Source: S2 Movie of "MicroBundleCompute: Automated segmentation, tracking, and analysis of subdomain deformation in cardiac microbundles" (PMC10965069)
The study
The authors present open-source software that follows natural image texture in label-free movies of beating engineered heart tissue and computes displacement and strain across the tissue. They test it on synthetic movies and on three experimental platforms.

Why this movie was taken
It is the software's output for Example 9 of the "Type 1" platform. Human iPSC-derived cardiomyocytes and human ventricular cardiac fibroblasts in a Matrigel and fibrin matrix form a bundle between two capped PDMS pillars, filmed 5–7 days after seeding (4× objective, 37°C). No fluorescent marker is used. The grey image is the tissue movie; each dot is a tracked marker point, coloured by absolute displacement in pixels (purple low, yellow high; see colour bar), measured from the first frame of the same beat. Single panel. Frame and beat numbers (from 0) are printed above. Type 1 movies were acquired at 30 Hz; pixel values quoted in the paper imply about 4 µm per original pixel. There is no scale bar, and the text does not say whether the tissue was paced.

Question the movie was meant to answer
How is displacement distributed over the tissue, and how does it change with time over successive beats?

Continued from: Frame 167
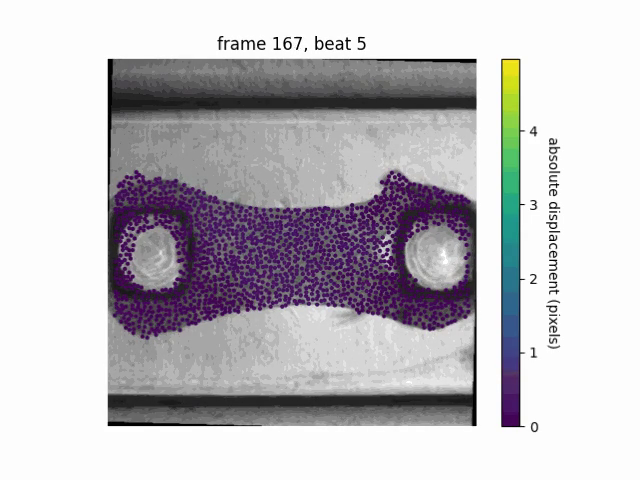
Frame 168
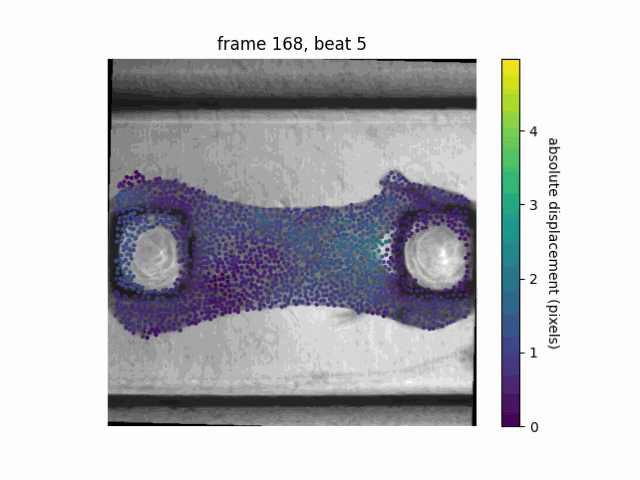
The muscle has entered the fast rising phase of its sixth twitch. Within one camera frame (about 33 ms), the free edge beside the pale gap went from under 0.5 to about 2 pixels (8 µm), probably as calcium recruits cross-bridges faster than the pillars build up load.

Displacement grows gradually along the shaft from the still corner near the opposite pillar, then drops to about 0.5 pixel on the post across the gap. That abrupt drop is a break in the tissue rather than a stretched attachment: the edge pulls away and the gap widens, while the flanks, moving about 0.6–0.7 pixel, carry the load around it. The opposite pillar's head has already bent about 1 pixel.

The shaft beside that pillar reversed as the rest sped up: it slid away from the gap one frame ago and is now drawn toward mid-shaft. The still corner therefore marks where the two motions cancel.

The map matches frame 91, again 77 frames earlier, so rhythm and load path remain stable.

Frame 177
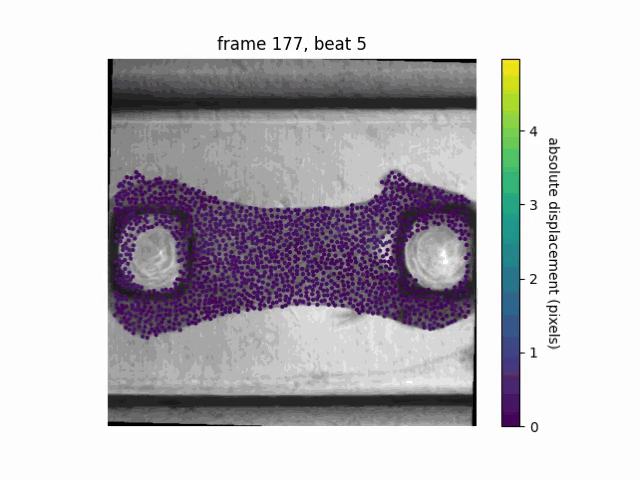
The muscle has completed its sixth twitch and is nearly back at rest. Shortening peaked near frame 171, with the pillar opposite the outgrowth bent almost 3 pixels, markers on its cap at about 3.5 (14 µm), and the free edge beside the gap slightly over 3, 77 frames after the matching peak of the third twitch. Twitch size and rhythm therefore still show no drift.

Relaxation was fast but somewhat slower than shortening: the head of that pillar gained about 2 pixels in the two frames after onset, but lost only about 1.3–1.5 in any two frames on the way back. Elastic recoil of pillars and matrix probably drives re-lengthening, held back by cross-bridges that are still letting go.

At that end, displacement rises from 2–2.5 pixels on the shaft side of the post to 3.5 behind it. Those high readings lie on the pillar's cap, so they show the flexible post bending at its free end rather than extra shortening of the tissue wrapped around it. Both pillars recoiled in step, each with about a third of its bend left at frame 175. The residual at frame 176 is about 0.5 pixel or less.

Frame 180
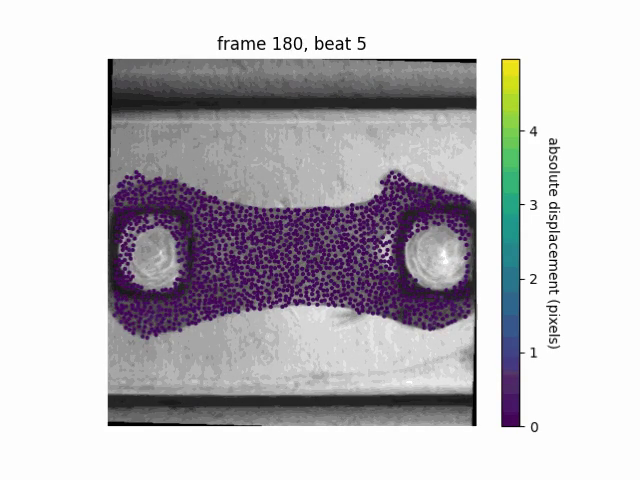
The muscle has finished its sixth relaxation and come to rest. The last trace of displacement, under about 0.5 pixel (2 µm), faded from the shaft within one or two camera frames, and nothing moved detectably by frame 180. From onset to baseline this twitch took about 0.4 s, much like the second.

During this tail the shaft looked slightly more displaced than the tissue around the posts, but the head of the pillar opposite the outgrowth was itself still bent by about 0.15 pixel, as much as the shaft beside it. Late cross-bridge detachment, viscous settling of the matrix and pillar recoil therefore cannot be told apart here, and the shift is close to tracking noise.

The zero has not yet been reset, so the bundle really has returned to its pre-twitch position within tracking precision, with no outlying marker beside the post. At the measured period, the next twitch is due near frame 192–193, about 0.4 s away.

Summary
This engineered human heart muscle turns synchronous cardiomyocyte shortening into pull on two flexible pillars. In such tissue generally, gap junctions spread excitation, calcium switches on cross-bridges, and elastic pillars and matrix help re-lengthen the muscle; the movie shows only the resulting motion.

Between frames 30 and 180 (about 5 s at 30 Hz) the bundle completed six twitches, starting near frames 39, 65, 90, 116, 142 and 167. The period was about 25.6 frames (0.85 s, 70 per minute), with no missed or early beat. In each, most of the shaft moved within one or two frames, shortening peaked about 0.1–0.15 s after onset, and displacement was back at baseline by about 0.4 s. The muscle then rested for roughly 0.4 s.

Peak displacement stayed near 3–3.5 pixels (12–14 µm), so contraction and load were probably stable. Calcium reuptake during rest probably supports that stability, but neither calcium nor force was measured.

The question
The movie answers this clearly for displacement, but only partly for mechanics. Early in each twitch, the free edge of the shaft beside the pale gap moves most, while the pillar across the gap has barely bent and a shaft corner near the opposite pillar stays almost still (frames 65, 91, 142, 168). At peak (frames 94, 120, 171), displacement is lowest mid-shaft, slightly over 3 pixels at the free edge, and about 3.5 on the cap of the opposite pillar. Both pillars bend inward and recoil together, and rest is uniform near zero (frame 180). The pattern repeats over six beats. The colours give magnitude only, but the markers move with the tissue and reveal direction. Force is not shown, and zero is reset each beat, hiding slow drift. The companion strain movie of the same recording (S3) shows the strongest shortening in mid-shaft, about 3–4%, and only about 0.5–1.5% toward the gap.

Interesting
1. The pale patch is almost certainly an open gap, and it widens by nearly 2 pixels (about 7 µm) at peak because the free edge moves about 3 pixels and the pillar behind it about 1.5. The flanks must carry the load around it, and they move about half a frame (roughly 17 ms) before their pillar bends. I am confident of the gap and moderately confident of the load path. Matrix and sarcomere staining of the flanks would test it.

2. The pillar opposite the outgrowth bends about twice as far as the other in every beat, yet the two rise and recoil within about a tenth of a frame of each other. That end only seems to recover last because it has further to return. A bundle held by two pillars should pull about equally on both, so a softer pillar or a higher grip is likely; in other devices bending depends on tissue height along the pillar (PMC12683227). Measuring each pillar's stiffness and the tissue's height would decide.

3. The whole shaft first slides by about 0.2–0.3 pixel away from the gap (frames 39, 90, 167), then the part beside the opposite pillar reverses toward mid-shaft one frame later. The direction repeats in three beats, so I am fairly confident of the slide and its reversal; the free edge is a probable cause. No firing site can be inferred at 30 Hz. Filming above 100 Hz alongside voltage imaging would separate sliding from activation order.

